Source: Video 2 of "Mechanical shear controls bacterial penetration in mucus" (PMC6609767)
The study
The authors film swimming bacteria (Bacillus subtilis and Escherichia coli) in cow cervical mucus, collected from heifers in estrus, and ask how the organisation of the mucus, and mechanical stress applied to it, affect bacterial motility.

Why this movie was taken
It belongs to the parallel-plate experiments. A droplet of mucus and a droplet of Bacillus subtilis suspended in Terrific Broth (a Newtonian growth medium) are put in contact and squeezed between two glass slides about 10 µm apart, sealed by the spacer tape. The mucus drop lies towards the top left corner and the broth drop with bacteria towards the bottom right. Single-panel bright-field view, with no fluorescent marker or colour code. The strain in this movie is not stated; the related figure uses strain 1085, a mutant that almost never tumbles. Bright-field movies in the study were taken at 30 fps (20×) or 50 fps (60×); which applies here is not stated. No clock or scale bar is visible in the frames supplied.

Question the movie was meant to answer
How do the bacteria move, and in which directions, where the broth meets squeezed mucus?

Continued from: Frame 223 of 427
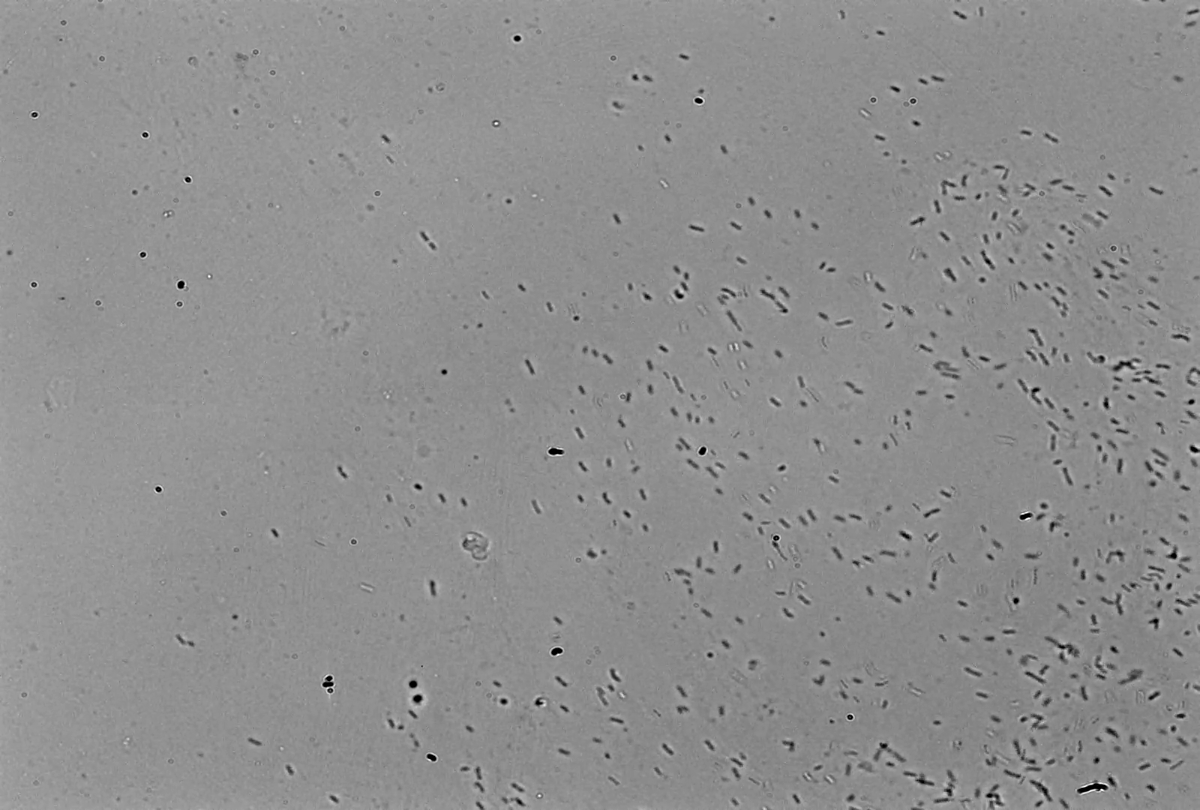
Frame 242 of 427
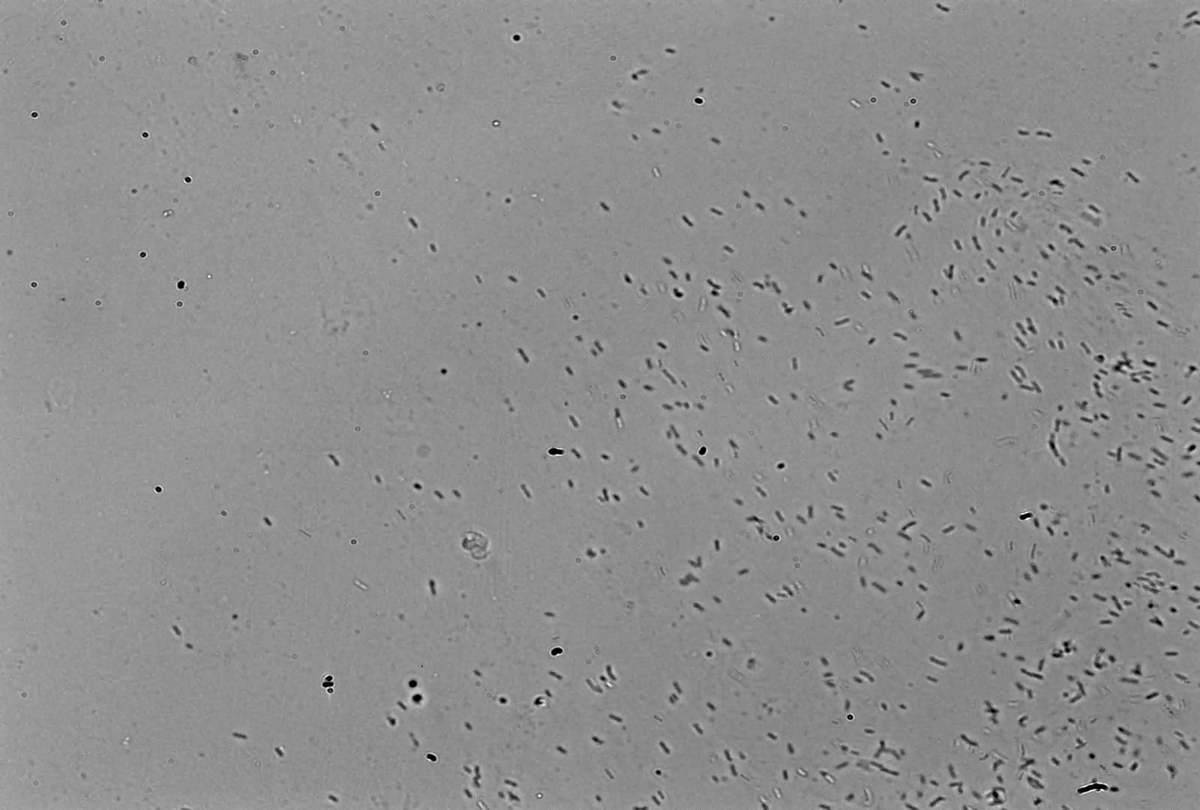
The deep bacteria are separating from their close partners, so those pairs were not stuck together. In the end-to-end pair I described as advancing as a unit, the leader gains about one body length while the follower hardly moves, opening a gap of more than a cell length. The bent pair deeper in spreads out the same way. This weakens the idea that a follower is merely held to its leader's pace. Followers are probably meeting their own obstruction in an uneven mucin mesh, although a brief fall in flagellar thrust or contact with the glass could do the same.

Other leaders still gain about one length on their existing headings, without visible reversals, and the stalled rod remains put.

Nearer the broth, several rods join end to end into a curved, steep file, while a neighbouring loose file bunches side by side. Such rapid regrouping suggests transient crowding and following there, rather than fixed tracks in mucus.

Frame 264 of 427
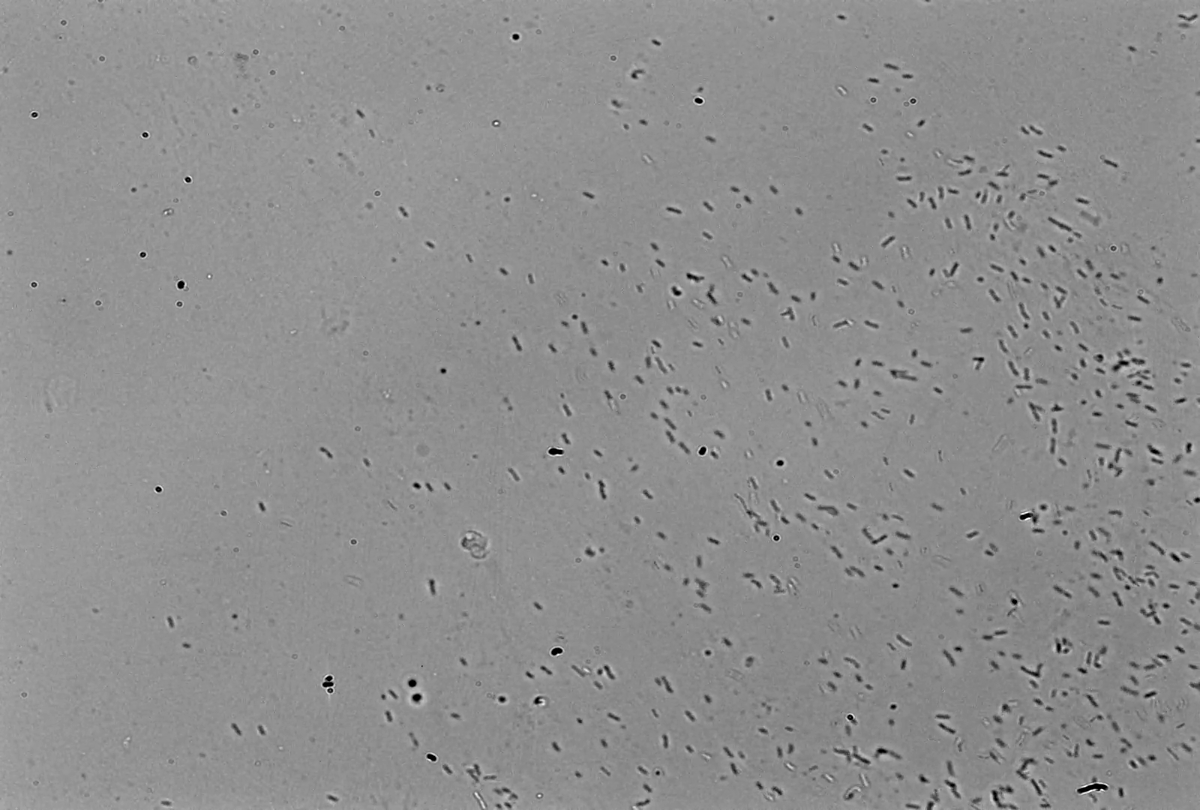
The deepest bacteria still gain about one body length into the mucus on their established headings, but progress is stop-and-go. In one deep pair, the leader swings from a shallow to a much steeper orientation while barely advancing, and the follower covers nearly two lengths and comes almost alongside. In another, the leader moves a little and the follower hardly at all. Such exchanges fit obstructions met one cell at a time in an uneven mucin mesh, and the pivot suggests that a held rod can still turn. The long-stalled rod stays fixed.

Midway across the contact zone, a rod that had been edging inward halts and then, at the end of the interval, starts backing off along its own axis. This is a true reversal, made without visibly swinging round. In *E. coli* swarms, jammed cells also escape by backing up (PMC7326100), so obstruction is a plausible trigger.

Nearer the broth, the curved steep file breaks into rods side by side, then a new file re-forms in almost the same place, probably with some different cells. My contrast between transient crowding and fixed tracks was therefore too sharp: a persistent local axis could guide a changing group. A few lengths away, a compact bundle travels on a much shallower course, so any such axis is local.

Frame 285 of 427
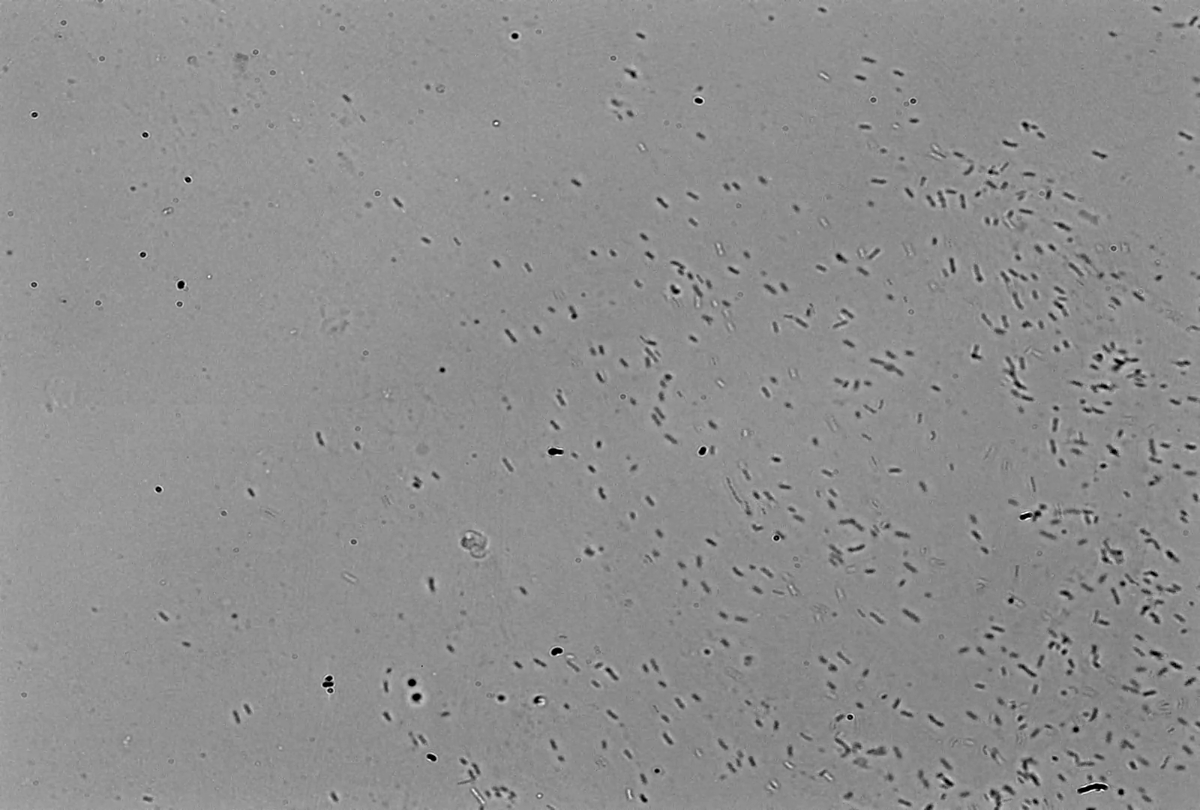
The deepest bacteria still swim into the mucus, and a cell there can change course without reversing, but midway across the contact zone some now retreat. The rod that had just begun backing off covers more than two and a half body lengths toward the broth, and a second rod leaves the same spot behind it and gains over two. Outward swimmers of this kind were rare before. They travel lengthwise, so a mucin axis would seem to work in both directions.

The deep rod that pivoted last time now advances about one body length along its new, steeper heading. Its follower covers nearly two lengths and ends beside it, also steeper than before. A local change in mucin direction or a shared obstruction could steer both; direct interaction between the cells is possible too. Most other leaders gain one to one and a half lengths. The long-stalled rod stays put.

Near the broth, rods in one steep file hold almost exactly the same places while neighbouring clusters rearrange around them. They are probably stuck to the glass or held in a strand. Some of the apparent persistence I attributed to a guiding axis could therefore come from immobile cells, making it weaker evidence for a lasting mucus track.

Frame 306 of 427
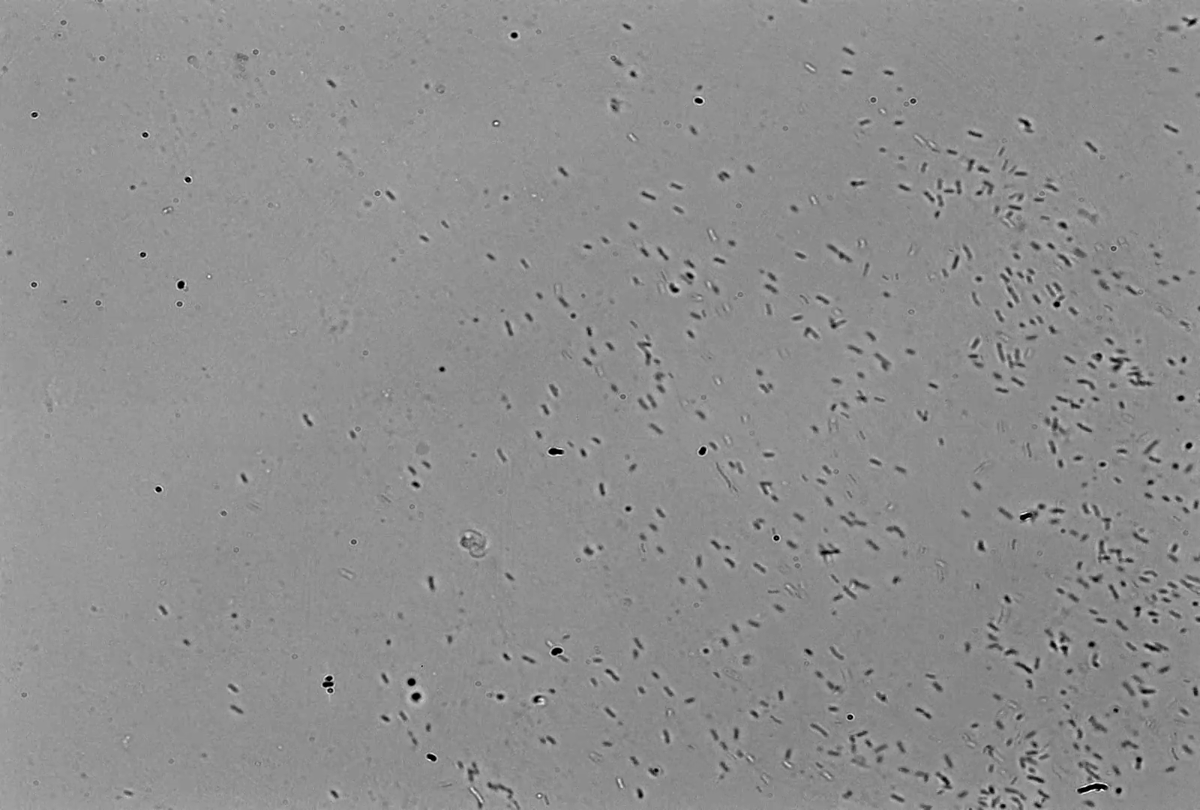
The deep bacteria still work their way into the mucus unevenly, mostly about one body length and up to nearly two, without visible reversals. The pair that had turned steep swings back to a shallower orientation; one rod then moves ahead, leaving a gap of more than a cell length, although close contact makes it uncertain which. Their steeper heading was therefore probably a brief detour around an obstruction, not a lasting change in fibre direction. Another deep rod stays fixed, consistent with trapping or adhesion.

Midway, the two retreating rods each gain another length or more toward the broth. A third rod, which swam in steadily and then stalled, slides back more than one length with its body still near the same axis. Obstructed cells can evidently back out as well as wait.

Holding up recurs nearer the broth, where a follower pivots almost in place while its leader advances about one length, and a small overlapping cluster shifts less than one length. There, the curved steep file opens into a row of parallel rods, side by side, which then loosens. Crowded rods tend to align in this way, so their order need not come from mucins, although a local mucus axis could still bias it.

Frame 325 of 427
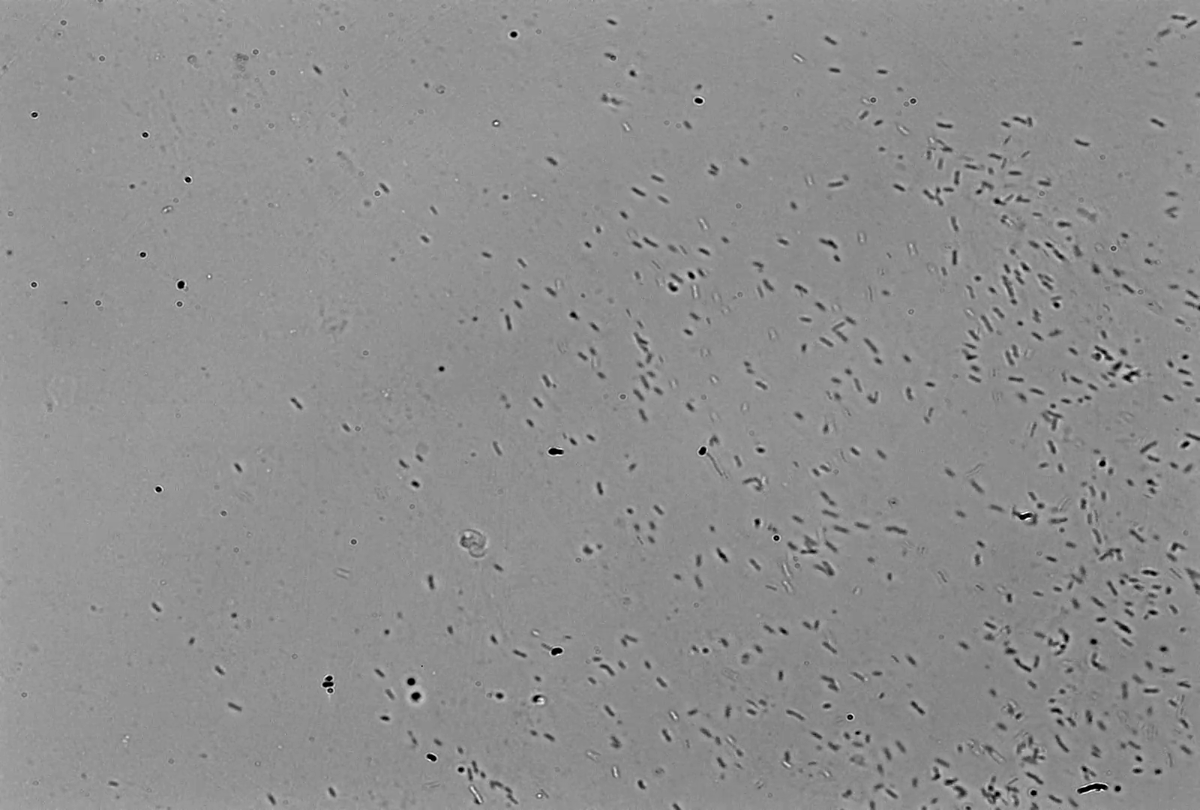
The bacteria keep advancing into the mucus, but a held-up cell may wait, pivot or turn back. In the deep pair that had just separated, the leader gains nearly two body lengths while the follower barely moves, so the gap widens further. Another deep rod swings across its former axis with almost no net progress. Continued thrust against a local mucin obstruction could produce such pivoting, as could adhesion by one end. Midway, by contrast, the two retreating rods carry on toward the broth by about one and two and a half lengths, and another rod that had wandered in and slowed curves back by nearly one. Most other leaders gain about one to one and a half lengths on established headings, and the long-stalled rod stays fixed.

Nearer the broth, a dark, compact cell or pair shortens almost to a dot, opens into a V and then resolves into two rods in nearly the same place. Overlapping cells tilting through the gap's depth would explain this, so apparent bends there need not mean flexing bodies. A nearby overlapping cluster also spreads into separate rods, which suggests its hold-up was temporary. Meanwhile, a rod passing a fixed particle covers two to three lengths into the mucus, so resistance still looks patchy.

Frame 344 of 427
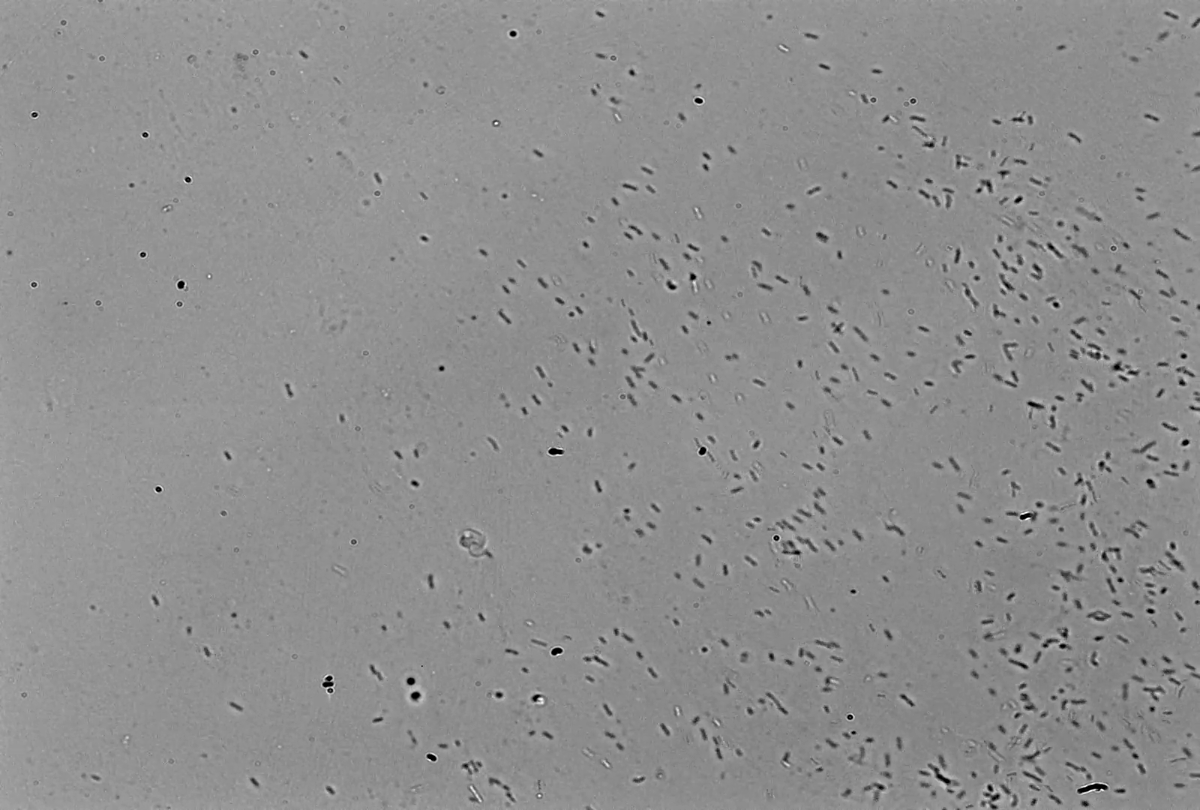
The deep bacteria keep penetrating the mucus slowly, mostly by one to one and a half body lengths, but their bodies tilt more than their paths turn. The leader of the separated pair swings steep again while still moving roughly along its earlier course, and another deep rod tilts similarly. My "brief detour" therefore looks more like recurrent tilting, probably including body wobble against the rotating flagellar bundle, with local mucin contacts adding to it. The long-stalled rod stays fixed, and I see no clear reversals.

Beside a fixed particle nearer the broth, scattered rods draw into a staggered row of parallel neighbours, all pointing into the mucus. Crowding behind slower cells could stack them, perhaps along a shared mucin axis. Just behind, a long doublet bends with almost no progress, suggesting a local hold-up. A V-shaped pair becomes an X in nearly the same place, confirming two crossing cells rather than one flexing body, probably at different depths.

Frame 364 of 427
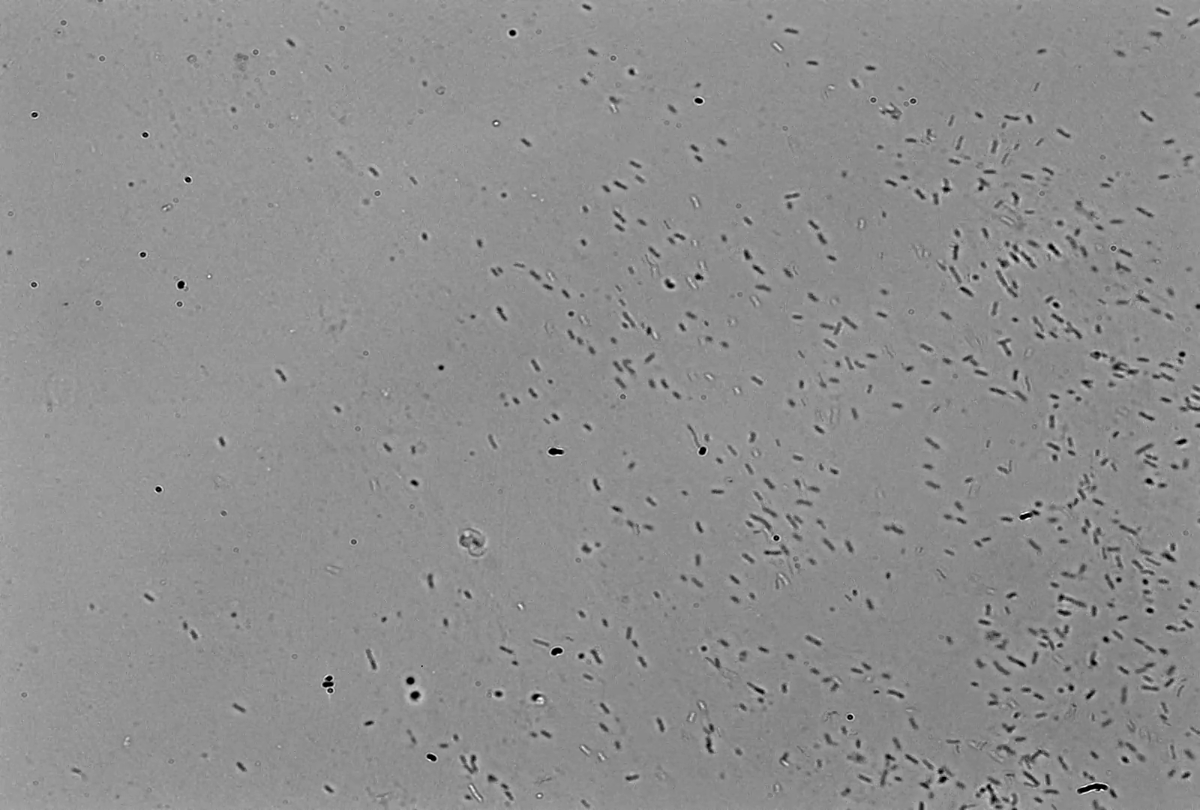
The bacteria are still working their way into the mucus by stop-and-go swimming, mostly about one body length and up to nearly two, with no clear reversals among the leaders. A deep follower closes nearly end to end on a rod that gains only about half a length. Ahead of them, a rod that was steep lies shallow again after a small advance, supporting recurrent tilting over a lasting turn. The long-stalled rod and several others hold position, so arrest, whether by mucins or by glass, affects a sizeable minority.

Nearer the broth, the staggered row moves past the fixed particle and spreads out, so its stacking was temporary. The bent doublet just behind straightens but barely advances. It is probably two sister cells hinged at their septum and pushing against a persistent obstruction, though two separate overlapping cells could look alike. Midway, several rods form a curved file, with those in front lying flatter; a locally curving mucin axis or following could produce this.

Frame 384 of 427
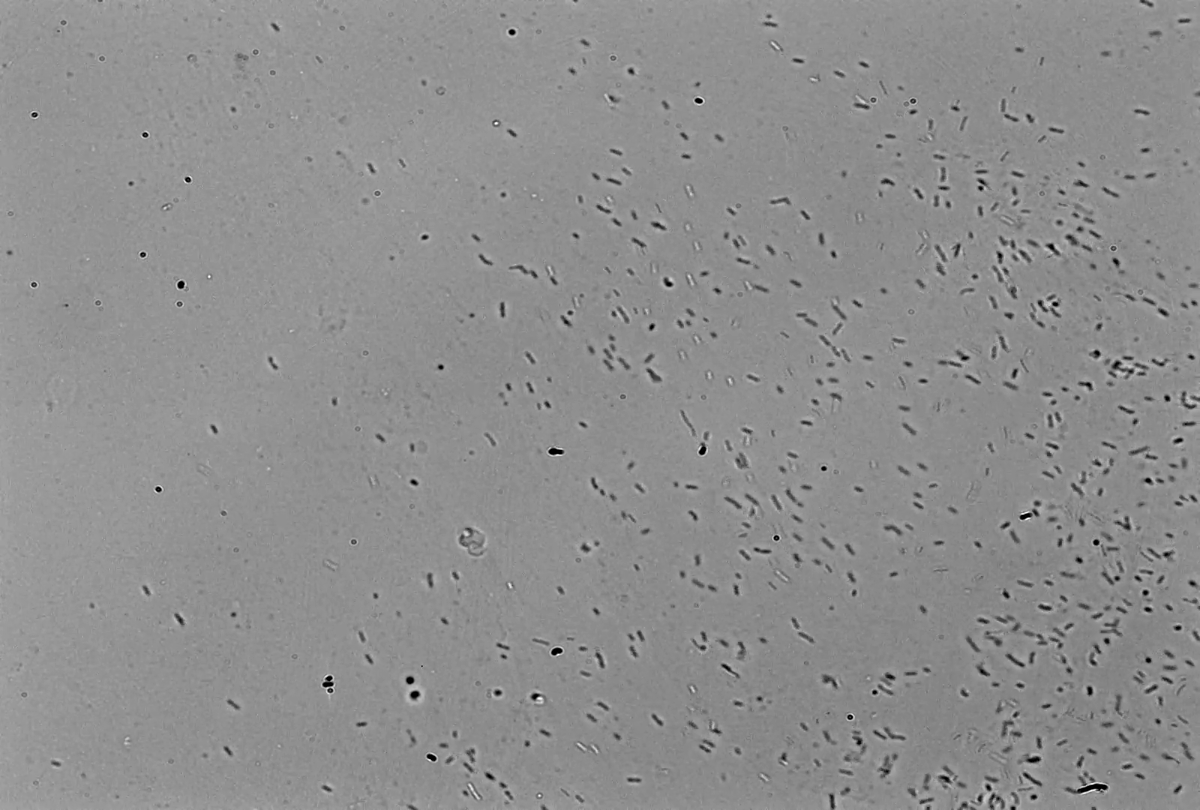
The bacteria keep threading into the mucus at uneven speeds, and partners deep in it behave in opposite ways. One pair advances together by about one body length and closes up, whereas what looked like a single long rod resolves into two cells: the leader gains more than a length and its follower about half. Unequal local mucin resistance or thrust could explain both. At the flank, rods gain up to nearly two lengths. Another rod swings steeper without net progress, consistent with partial trapping or one-ended adhesion, and I see no clear reversals.

Nearer the broth, a curved file tightens and then disperses, while the hinged doublet still barely moves, so its obstruction persists. Dark round spots appear among the rods and then hold position. They may be bacteria tipped end-on in the gap, or particles coming into focus. So some dots I used as fixed tracers might themselves be bacteria, making them a less certain test for flow.

